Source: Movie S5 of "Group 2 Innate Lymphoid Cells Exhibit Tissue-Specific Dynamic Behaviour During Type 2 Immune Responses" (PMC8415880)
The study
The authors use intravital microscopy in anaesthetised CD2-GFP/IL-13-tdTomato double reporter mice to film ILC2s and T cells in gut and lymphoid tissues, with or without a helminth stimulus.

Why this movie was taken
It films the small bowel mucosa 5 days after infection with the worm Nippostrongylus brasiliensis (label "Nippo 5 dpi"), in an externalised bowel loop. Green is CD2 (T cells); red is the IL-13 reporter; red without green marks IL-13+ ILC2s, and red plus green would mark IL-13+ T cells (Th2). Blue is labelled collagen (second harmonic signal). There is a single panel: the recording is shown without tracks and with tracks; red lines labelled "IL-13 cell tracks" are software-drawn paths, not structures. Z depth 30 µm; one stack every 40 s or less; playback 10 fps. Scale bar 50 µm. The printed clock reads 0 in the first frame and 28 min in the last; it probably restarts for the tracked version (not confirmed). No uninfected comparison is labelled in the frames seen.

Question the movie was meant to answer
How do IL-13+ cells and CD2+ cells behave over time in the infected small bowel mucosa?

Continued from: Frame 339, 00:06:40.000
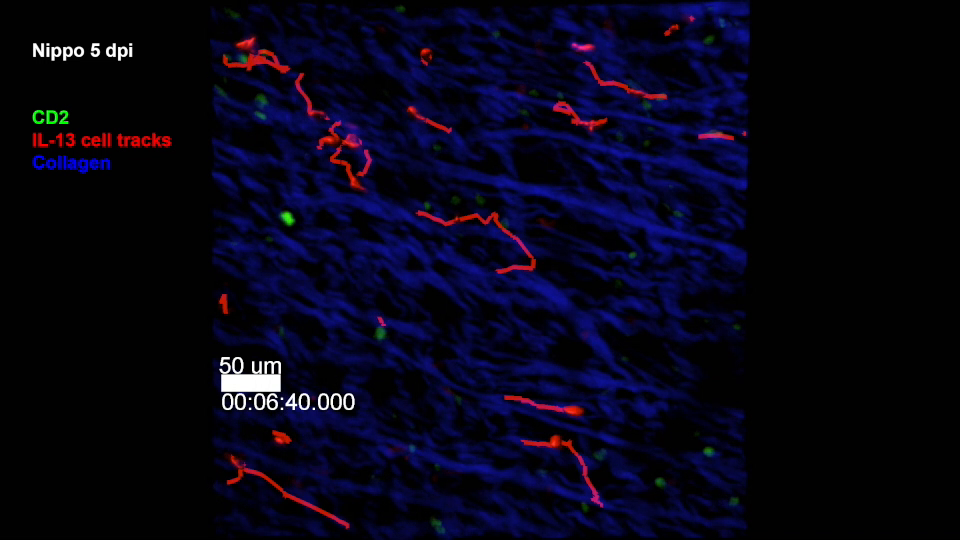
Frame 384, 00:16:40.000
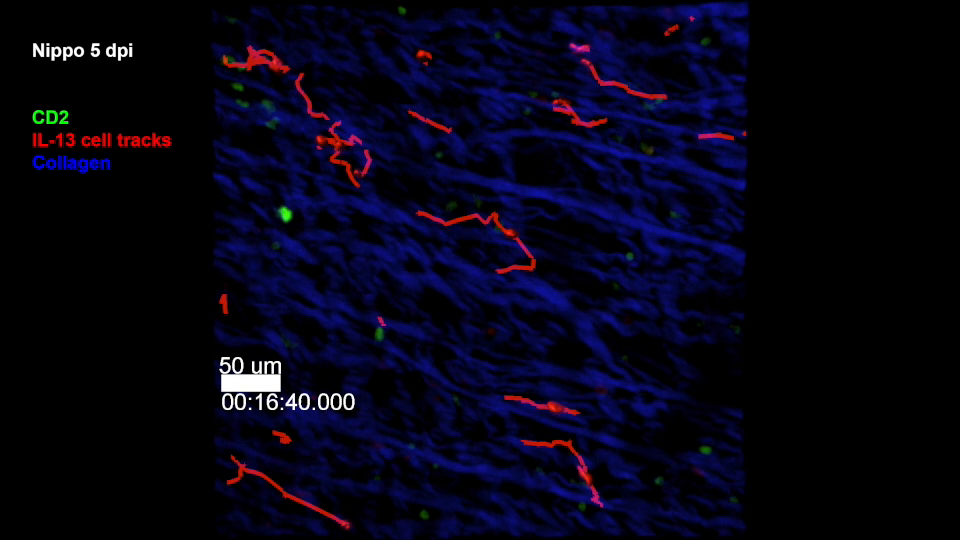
IL-13+ ILC2s pause and change direction, but the two need not coincide. The dim central ILC2 almost stops between about 6 min 40 s and 9 min 20 s on an unbent stretch of its path, then brightens and moves on some 35 µm. It reaches its sharp bend only at about 13 min 20 s, next to a stationary CD2+ cell, and within about a minute turns across the collagen bundles, passing over that T cell and covering about 20 µm while staying within a few micrometres of it. Contact might influence the turn, but a physical obstacle, a local cue or chance overlap in depth could do the same. The lowest ILC2 does wait at its bend, for almost three minutes, before heading across the bundles, covering about 40 µm overall.

Tempo still differs between neighbours: the upper ILC2 climbs at a steady 5–6 µm/min until it merges with others, while the bright lower one makes only about 16 µm of its 65 µm run. In the looped cluster, two ILC2s come together, fitting local search, though identities are uncertain.

The ILC2 at its short path's end is gone by 10 min. The brightest T cell stays put, and the CD2+ cell that lost its partner also remains.

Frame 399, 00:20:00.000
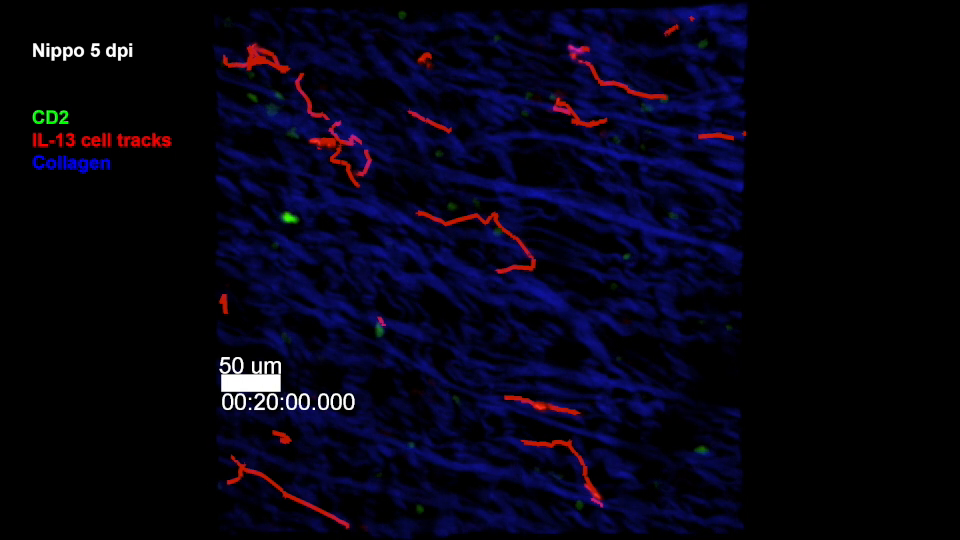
The IL-13+ ILC2s again alternate pauses and bouts, each cell on its own schedule. The bright lower ILC2 lies almost still until about 19 min, then stretches along the collagen and shifts roughly 12 µm, mostly in the last 40 s. The lowest ILC2 instead keeps creeping across the bundles, covering about 17 µm (near 5 µm/min). After turning, the dim central ILC2 lingers against the CD2+ cell until 18 min 40 s, creeping at about 3 µm/min, then thins and slides nearly 20 µm down its path by 20 min. Slowing while the cells touch and speeding up on leaving would fit an interaction, though one cell cannot establish it.

In the looped cluster, the paired ILC2s draw out end to end into one rod. The paths add no proof of contact there.

A dim IL-13+ signal below the centre shifts about 15 µm and fades without any path, and another faint one visits the same T cell as the central ILC2, so the tracks probably leave out faint or briefly visible cells. Small CD2+ cells rearrange near the upper cluster, while the brightest T cell elongates almost in place.

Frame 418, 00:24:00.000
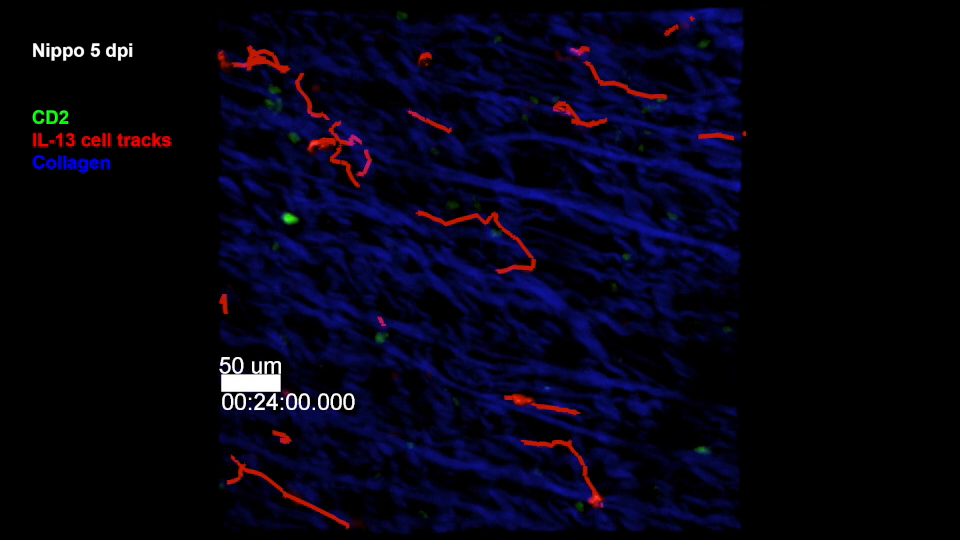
The IL-13+ ILC2s show that patrolling includes slow creeping as well as bursts. After its rapid step, the bright lower ILC2 keeps moving at about 4 µm/min, covering some 17 µm of its path along the collagen as its stretched body gathers into a compact one. The dim central ILC2 creeps round its second sharp bend at roughly 4–7 µm/min without a clear stop, rounding up at the turn before stretching out along the new heading, so it can repolarise while still moving. The lowest ILC2 nears its path's end and rounds up beside a stationary CD2+ cell.

An IL-13+ signal appears again below the scale bar without a path, so the tracks do miss brief arrivals.

Several small CD2+ spots each show for one time point at scattered places, mostly around 20 min 40 s and 22 min, while neighbouring cells and fibres stay unchanged. This makes blood-borne cells or debris a more plausible source for them than crawling T cells. The brightest T cell stays put.

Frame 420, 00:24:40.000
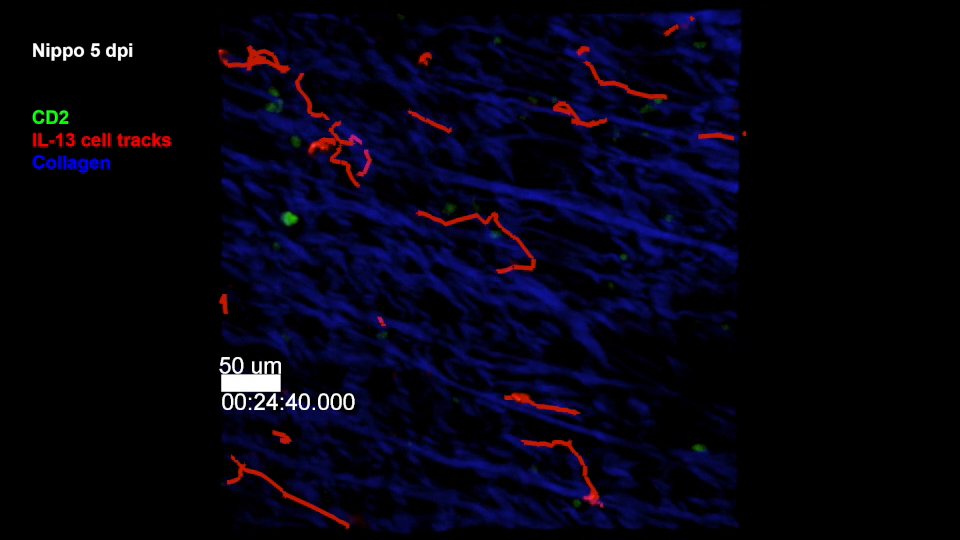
The gut wall probably tilts or shifts slightly in depth here, as in the first pass of these same 40 s. Collagen thins out toward one lower corner while IL-13+ ILC2s near the upper edge, the trackless newcomer below the scale bar and several CD2+ cells all dim together, which independent crawling would not readily explain.

Beneath that shared shift, ILC2 behaviour differs little. The dim central ILC2, already round its second bend, advances some 7–10 µm along the final leg of its path, where a faint trace of it shows. The bright lower ILC2 barely advances, having paused short of its path's end. The lowest ILC2 becomes more irregular in place, probably probing, beside the same CD2+ cell. The brightest T cell broadens without leaving.

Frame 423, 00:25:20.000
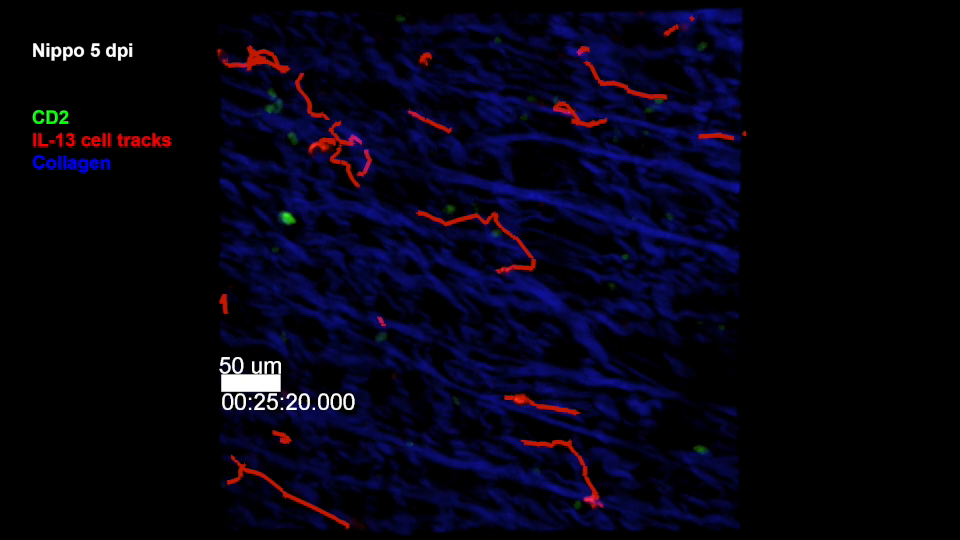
The gut wall partly settles back in depth, as in the first pass of these same 40 s, so this replay is a consistency check rather than a second observation. Collagen returns toward the lower corner while the IL-13+ ILC2 near the upper edge brightens again. The trackless newcomer below the scale bar also returns, dimly and close to where it was lost, so its disappearance was at least partly tissue movement.

The dim central ILC2 advances about 7 µm along its path's final leg and shows more clearly near the end, still crawling after its second bend, though some of its brightening may come from the depth shift. The bright lower ILC2 rounds up almost in place, with roughly 15 µm of path still ahead, so it is between bouts rather than finished. The lowest ILC2 extends short projections beside the same stationary CD2+ cell, probably probing. The brightest T cell becomes more compact without leaving.

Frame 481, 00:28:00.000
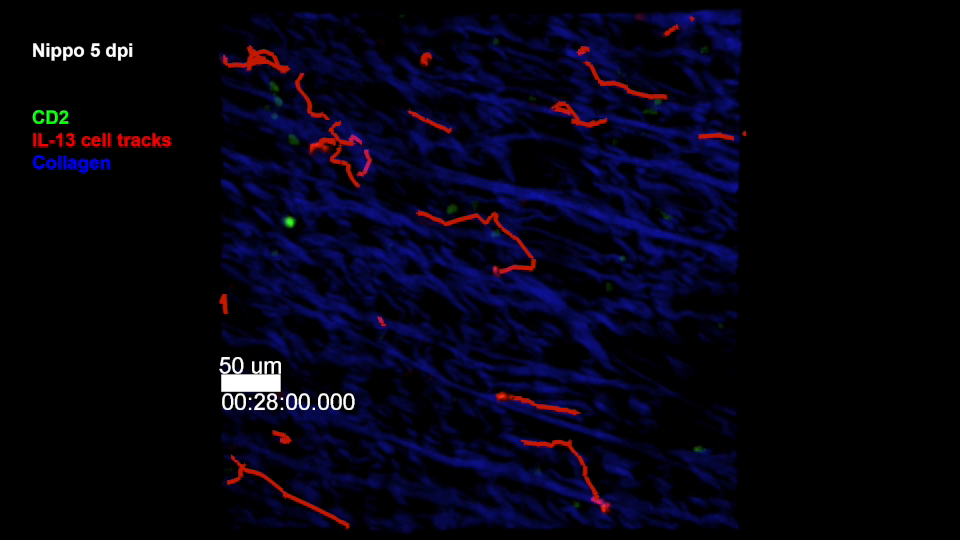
The IL-13+ ILC2s finish their replayed patrols where their paths predicted, which strengthens the earlier assignments and speed estimates for the long tracks without adding independent data. The bright lower ILC2 resumes crawling along the collagen, covers most of its remaining 14 µm or so by 27 min 20 s and then nearly stops. The dim central ILC2 gathers its stretched body into a compact oval at its path's end, consistent with pulling in its rear before a pause. The lowest ILC2 loses its short projections, elongates and shifts about 8 µm away from a CD2+ cell that stays put, so its probing ends in another short step.

A CD2+ cell beside one short IL-13+ path, dim since the depth shift, fades further by 27 min 20 s; it may have moved out of this depth, though slight tissue movement could do the same. The brightest T cell rounds up almost in place. Overall, ILC2s patrol unevenly, and several stay by a T cell for four to eleven minutes before parting, but these images cannot show whether infection or T-cell contact drives that behaviour.

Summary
Worm infection is known to induce IL-13 in ILC2s, which promotes mucus, smooth-muscle responses and worm expulsion. Here, about twenty IL-13+ cells, most lacking CD2 and so probably ILC2s, lie among collagen bundles at 0 min. They crawl in stop-and-go bouts, usually 4–7 µm/min with bursts to about 13–16 µm/min, extending lobes and drawing in their rear, which suggests amoeboid migration. Between 0 and 28 min, one ILC2 runs about 65 µm along the fibres, two others travel roughly 110 and 165 µm with sharp turns across them, and another crosses about 100 µm near the lower edge in some 11 minutes, while a small round one barely leaves its place. Two ILC2s align end to end by 20 min and stay merged to 28 min. Four encounters with CD2+ T cells that could be followed last about four to eleven minutes before the cells part; the brightest T cell reshapes almost in place throughout. One cell carrying both markers crawls more than 80 µm and may be a Th2 cell. Around 24–25 min the wall probably shifts in depth, making some disappearances ambiguous. The tracked replay shows the same 28 minutes, so it adds path detail, not independent data.

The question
The movie answers it partly. IL-13+ ILC2s clearly migrate, unevenly and intermittently: comparing 0, 20:40 and 28:00 shows the displaced lower cells, and the replay at 20:00 and 28:00 shows straight, bent and confined paths. CD2+ cells are less clear. The brightest stays put, while smaller ones rearrange, appear or fade; single-stack streaks and spots look blood-borne, and no T cell is tracked. ILC2–T cell contacts are neither fleeting nor permanent: one pair stays together from 0 to nearly 11 min, another from about 14 to 18:40, although depth overlap can mimic touching. A companion recording of infected small bowel (Movie S6) shows one pair still together at 49 min, so contacts there can last longer. In other work, ILC2s and T cells support each other through MHC class II during this infection (PMC4148706), but this movie reports no such signal. Double-positive cells are rare: the single candidate shines equally for both markers and could be autofluorescent. The movies opened for comparison include uninfected Peyer's patch but no uninfected small bowel, so infection cannot be shown to cause this behaviour, nor can the effect of the encounters be read.

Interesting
1. The dim central ILC2 reaches a stationary CD2+ cell at about 14 min, turns across the bundles over it, creeps at about 3 µm/min while touching it, then speeds up on leaving at about 19 min. A second faint IL-13+ cell visits the same T cell. This could be a real interaction, an obstacle or a shared path; the timing is clear, the cause is not. Calcium imaging in T cells, or blocking MHC class II, would test it.

2. Two ILC2s gather near the upper cluster, merge by 20 min and remain together, changing from rod to arch, to 28 min; others merge by 15 min or settle against a sedentary ILC2. This could be a local niche or cell–cell signalling. I am fairly sure they stay close but unsure they touch. Multicolour ILC2 labelling with finer depth sampling would separate contact from overlap.

3. Bright IL-13+ objects fall from about 18 at 0 min to 11 at 28 min. ILC2s may leave this layer, but the round ILC2 that never leaves loses about half its signal, so bleaching or a depth shift explains at least part; confidence in departure is low. Deeper stacks, photoconverted ILC2s followed into neighbouring layers, and a fixed-tissue bleaching control would distinguish these.

